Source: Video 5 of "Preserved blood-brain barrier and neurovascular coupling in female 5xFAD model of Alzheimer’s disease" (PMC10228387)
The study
The authors use two-photon microscopy in living, anaesthetised adult mice, through a cranial window over the somatosensory barrel cortex, to examine blood-brain barrier function and neurovascular coupling in 5xFAD mice (an amyloid-beta model of Alzheimer's disease) and wild-type littermates.

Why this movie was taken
The study counts fluorescent albumin spots (punctae) at vessel walls as a measure of adsorptive-mediated transcytosis, and this movie examines the nature of those spots. Fluorescently labelled bovine serum albumin (BSA) was injected into the bloodstream; green is BSA signal (probably the Alexa488 conjugate; tissue autofluorescence may contribute). One panel, a single focal plane through the wall of a pial arteriole: vessel lumen at the bottom, endothelial cell in between, abluminal side at the top. Recorded 3-4 h after injection. The printed clock (min:sec) runs from 00:00 to 03:02 over 25 frames, about 7.6 s apart if evenly spaced. Scale bar 5 µm. The genotype of this mouse is not stated.

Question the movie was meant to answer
How do BSA punctae within the endothelium behave over a few minutes, and are they fixed or free?

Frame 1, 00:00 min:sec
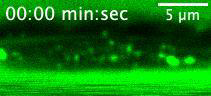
The inner wall of a pial arteriole is lined by endothelium, whose tight junctions restrict albumin, so BSA that enters is probably taken up in vesicles. In adsorptive-mediated transcytosis, albumin binds the luminal membrane, is internalised, and is either carried across to the abluminal side or sorted to endosomes and lysosomes. Other work finds vesicles denser in the endothelium of brain arterioles than of capillaries, and shows them carrying tracer from the blood (PMC10294539).

Three to four hours after injection, BSA still fills the plasma: the lumen is bright, with streaks probably left by blood cells flowing past during the scan. The wall beside it is mostly dark, so albumin has not flooded the cytoplasm but sits in discrete punctae. Many are faint and around half a micrometre across; a few brighter ones, about a micrometre or more, lie near the luminal side. Single caveolae (roughly 70 nm) are too small to resolve, so the large bodies are probably endosomes or lysosomes that have pooled cargo. Autofluorescent lysosomes could look similar, but another movie of this study shows wall punctae absent at injection and accumulating over two hours, which favours BSA.

A faint straight line runs along the wall about 2.7 µm from the lumen. It is probably the internal elastic lamina, since thin bright lines border some surface vessels in the study's autofluorescence movie. The punctum nearest the abluminal side lies beyond it, so may already be outside the endothelium.

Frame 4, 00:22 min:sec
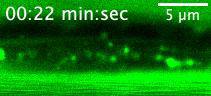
Over these 22 s the endothelium holds most of its larger albumin compartments nearly in place while its smaller ones shift. The whole wall, including the luminal edge, moves about 0.1-0.2 µm toward the lumen; that shared shift is vessel or tissue motion, not transport. Allowing for it, the two large bodies near the lumen stay put, whereas several medium punctae slide about 0.1-0.3 µm along the wall. One beside the larger body moves about 0.2 µm away from it, which could be jostling in the cytoplasm or short motor-driven steps; it is too small to tell.

Near the body at the edge of the imaged stretch, a small punctum moves farther, about 0.6 µm along the wall between 00:07 and 00:22, opposite to the medium punctae. That is roughly 0.04 µm/s, and shared drift cannot explain it, so slow transport is already possible here.

The faintest punctae change most: some fade, others appear, and few can be followed with confidence. They may be small vesicles moving through the thin focal plane, though noise contributes. A faint oblique streak about 1.5 µm long, seen only at 00:22, might be a tubule or moving vesicle. The larger body gains a bulge toward its neighbour, but fusion is not shown, nor is any punctum seen crossing the wall.

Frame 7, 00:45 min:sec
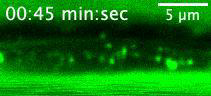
The endothelium keeps most of its albumin compartments in a stable arrangement while the dimmest ones turn over and the large bodies near the lumen reshape. The whole set of punctae shifts about 0.2 µm, both along the wall and toward the lumen, so most of the displacement is again tissue motion, not transport.

The large body stays nearly in place, but its bulge toward the adjacent punctum persists at 00:30, reaches it as a continuous strand at 00:38, and thins by 00:45. The smaller partner loses about a third of its signal between 00:22 and 00:30, in one scan, and shifts a further 0.2 µm or so relative to its surroundings. The strand suggests a brief tubule or a faint vesicle passing between them; the two bodies stay distinct, so fusion is not shown. The lost signal may be albumin leaving the compartment or part of it tilting out of focus.

The edge body recedes about 0.2 µm by 00:30, more than shared drift explains in that scan. Beside it, one faint punctum fades within about 15 s, and the earlier oblique streak does not persist. In mid-wall, dim punctae brighten and fade between scans while their medium neighbours stay traceable. Small vesicles drifting out of focus probably explain this, though noise or slight focal drift could contribute. No albumin punctum is seen completing a crossing.

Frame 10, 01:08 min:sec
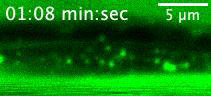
Albumin compartments in the endothelium behave as loosely tethered: each keeps its neighbourhood but shifts within a few tenths of a micrometre. The luminal edge and punctae again move together, about 0.25 µm toward the lumen. Slow arteriolar narrowing or tissue drift could do this; one wall cannot tell.

After allowing for that, the punctum beside the large body draws about 0.2-0.3 µm closer to it over successive scans, partly reversing its earlier separation. The faint strand between them is clear at 00:53 and weakens over the next two scans without a clear break. Its presence along the same path as at 00:38 favours a thin tubule or a shared track over a chance passing vesicle, though blur between two approaching bright neighbours could contribute. The two remain distinct, so fusion is not shown. The large body also lengthens along the wall, as a deformable endosome might.

In mid-wall, one dim punctum comes to lie about 0.3 µm nearer the lumen relative to its neighbours, in small steps over three scans, through movement or replacement. This is a fraction of the wall's depth, and no punctum is seen crossing the endothelium.

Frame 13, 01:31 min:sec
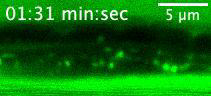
The endothelium's largest albumin compartment resolves progressively into two lobes. Elongated at 01:08, it is notched at 01:23, and by 01:31 it shows two peaks about 0.8 µm apart, with signal still bridging them. An endosome may be dividing, or two touching compartments may be separating or rotating into the focal plane, so the earlier "deformable endosome" reading is now less secure. The adjacent punctum dims and stretches into its faint strand, which favours a tubular or reshaping compartment over a fixed round one.

In mid-wall, a dim punctum disappears after 01:16, and at 01:23 one appears about 0.8 µm along the wall, nearer its neighbours, although the wall itself drifts slightly the other way. If it is the same vesicle, it averaged roughly 0.1 µm/s, compatible with motor transport; replacement from another plane is equally possible. The edge body has almost left the imaged stretch, partly carried by shared drift. Near it, a streak about 1.4 µm long, parallel to the wall, appears only at 01:31, perhaps a tubule or moving carrier.

The wall again shifts toward the lumen, by only about 0.1 µm; most medium punctae keep their arrangement, and none is seen crossing.

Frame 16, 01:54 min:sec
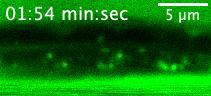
The endothelium now shows its clearest transport of albumin so far: two punctae travel along the wall in opposite directions. A newly visible punctum advances about 0.5 µm, then 0.75 µm, toward a nearly stationary medium neighbour between 01:38 and 01:54, averaging about 0.09 µm/s. The streak seen at 01:31 lay at the same depth farther back, so it may have been this carrier in faster motion. A dimmer mid-wall punctum moves about 0.85 µm the other way. Shared tissue drift cannot carry them in opposite directions past neighbours that hold their places. Steady steps fit motor transport along microtubules better than random diffusion, though three scans cannot prove it. "Loosely tethered" therefore describes only some compartments.

Compartments also meet. Two dim mid-wall punctae about 0.8 µm apart at 01:38 become one round punctum at 01:46, carrying about their combined signal, so both cargoes probably came together. By 01:54 it is dimmer and elongated, so overlap or a brief contact is as likely as lasting fusion. Near the lumen, the two lobes of the large body separate slightly, to about 0.9 µm, while a smaller punctum closes on the nearer lobe until they blur together, which again could be docking, fusion or overlap.

Both travelling punctae keep nearly constant depth, so neither is seen crossing the wall.

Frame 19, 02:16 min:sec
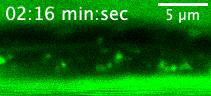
The endothelium's albumin traffic now looks bidirectional, because a carrier that had been advancing turns back. The punctum that ran toward its nearly stationary neighbour closes a further 0.4 µm or so over two scans, then retreats about 0.5 µm in the next, dimming as it goes. Such reversals fit opposing microtubule motors, but confined diffusion could also produce them. The dimmer punctum that ran the other way continues about 0.5 µm in its original direction as it fades.

The bright body at the edge of the imaged stretch, scarcely visible at 01:54, returns from 02:01 and shows about 0.5 µm of itself by 02:16, while shared drift is slight. An endosome-sized compartment may have moved back along the wall, though it could have risen into focus.

In mid-wall, the recently merged punctum draws out at 02:01 into a chain reaching its neighbour, and by 02:09 two bodies stand there again, so cargo may be redistributing between them. Near the lumen, the two lobes now peak about 1.2 µm apart with a faint bridge, so the approaching punctum may have fused with or replaced one lobe. The strand beside them gathers into a broader patch, supporting a reshaping tubular compartment. The punctum nearest the abluminal side barely moves, and none crosses the wall.

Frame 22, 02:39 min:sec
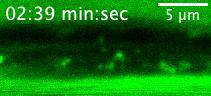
The endothelium continues to shuffle albumin between a few persistent sites, and the shared drift has almost stopped, so local changes stand out better. The carrier that had retreated from its neighbour slips about 0.3 µm farther away by 02:32, fading, and is gone at 02:39. In that same scan the neighbour acquires a second lobe about 0.5 µm away, toward its abluminal side. If the lost carrier made it, it reversed and travelled over 2 µm at roughly 0.3 µm/s, plausible for a microtubule motor. The lobe is about as bright as that carrier was at its brightest, and the neighbour loses little of its own signal. This favours an arrival, by that carrier or one from another plane, over stretching of the neighbour.

Near the lumen, the two lobes form one continuous bar, its ends still about 1.1 µm apart. This weakens the division reading and favours a compartment changing shape, or two that stay in contact. The patch beside them remains separate. Together these bodies now hold less than half of their starting signal, while the bright central punctum has not dimmed, so bleaching alone does not explain the loss; albumin leaving them or local movement out of focus could. The edge body recedes about 0.2 µm, so its return was not sustained one-way transport. The abluminal-most punctum holds its place, and none crosses the wall.

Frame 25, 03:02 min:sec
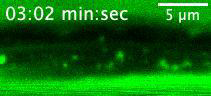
The endothelium separates one compact pair of albumin compartments and keeps others in motion. The mid-wall punctum that gained a second lobe at 02:39 resolves by 02:47 into two punctae about 1.2 µm apart, which then hold that spacing through 03:02. Most of the separation occurs within one scan, as in a brief motor-driven pull. The departing punctum carries about as much signal as the one left behind, which has lost only a little. Division of one compartment would have cost it more, so a carrier that arrived, touched and moved on past fits better than fission. Shared drift is negligible: the bright central body barely moves.

A dim mid-wall punctum glides about 0.8 µm along the wall at roughly 0.035 µm/s. It is probably the one that ran about 1.3 µm the opposite way between 01:38 and 02:16, so this is a second carrier to reverse, probably by slow transport. The edge body advances about 0.3 µm, then slips back slightly. Near the lumen, the bar again shows two peaks about 1.3 µm apart, and its neighbouring patch condenses into a punctum, so reshaping remains as likely as division.

Over three minutes, the punctae behave neither as fixed deposits nor as freely diffusing: most are loosely confined, some make directed runs, and none is seen crossing the wall.

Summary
Tight junctions restrict albumin at the arteriolar endothelium, so BSA probably enters in vesicles that can carry it across the cell or sort it to endosomes and lysosomes. Three to four hours after injection, BSA still fills the plasma, while the endothelium holds it in discrete punctae within a mostly dark wall.

From 00:00 to 00:45, most larger compartments stay nearly in place once shared tissue drift toward the lumen is allowed for, while the dimmest appear and fade; a strand links the two large bodies near the lumen at 00:38. By 01:31 the largest resolves into two lobes. These separate, form a continuous bar by 02:39, then peak apart again by 03:02, so reshaping is as likely as division. Between 01:38 and 01:54, two punctae move along the wall in opposite directions, one at about 0.09 µm/s, and two others briefly become one with their combined signal. Both travellers later turn back. At 02:39 a mid-wall punctum gains a second lobe, and from 02:47 two separate punctae persist; the added signal favours an arriving carrier over fission. The near-lumen bodies lose about half of their signal over the movie while the central punctum does not dim. The abluminal-most punctum barely moves relative to the surrounding tissue.

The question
The BSA punctae are neither fixed deposits nor wholly free. Many remain loosely confined to a neighbourhood, some make short, probably motor-driven runs along the wall with reversals, and the larger ones change shape. Opposite runs at 01:38-01:54 are the strongest evidence, because tissue drift cannot produce them; 02:39-02:47 adds an abrupt separation. Slower creep also occurs: two medium punctae move about 0.6-0.9 µm along the wall over the first two minutes, relative to the abluminal-most one.

The movie answers the question partly. It clearly shows that punctae move within the wall, but one thin plane sampled every 7.6 s cannot secure identities or distinguish directed transport from confined diffusion in every case. No punctum is seen being taken up, crossing or released, so motion alone does not demonstrate transcytosis.

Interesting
1. Clear runs follow the wall, not the lumen-to-brain direction, and reverse. Microtubules aligned with the vessel may route albumin through endosomal sorting before any exit. In brain capillaries and venules, nanoparticles inside endothelium also move in a way inconsistent with simple diffusion, with no net bias along blood flow (PMC8257611). Moderate confidence in the motion, low in the cause. Test: fast volumetric imaging with labelled endothelial microtubules, and acute nocodazole.

2. The largest compartment alternates between two lobes and a bar, with a strand that condenses into a punctum beside it, while this group loses signal that a nearby punctum keeps. This could be a tubulating sorting endosome exporting albumin, or separate compartments in contact that partly leave the focal plane. Moderate confidence in the reshaping, low in the identity or export. Test: Rab5, Rab11 and LAMP1 reporters with BSA in volume imaging, and correlative electron microscopy.

3. Most punctae lie between the lumen and a faint line about 2.7 µm away, probably the internal elastic lamina. That is thick for endothelium away from its nucleus, so the plane may graze the cell or include its nuclear region. The abluminal-most punctum, which holds its place, lies beyond the line and may already be in basement membrane or smooth muscle; another study found albumin beyond the smooth muscle of mouse brain arterioles (PMC10294539). Low confidence. Test: label elastin, endothelial membrane, nuclei and smooth muscle in the same plane, and image it before BSA injection to exclude autofluorescence.

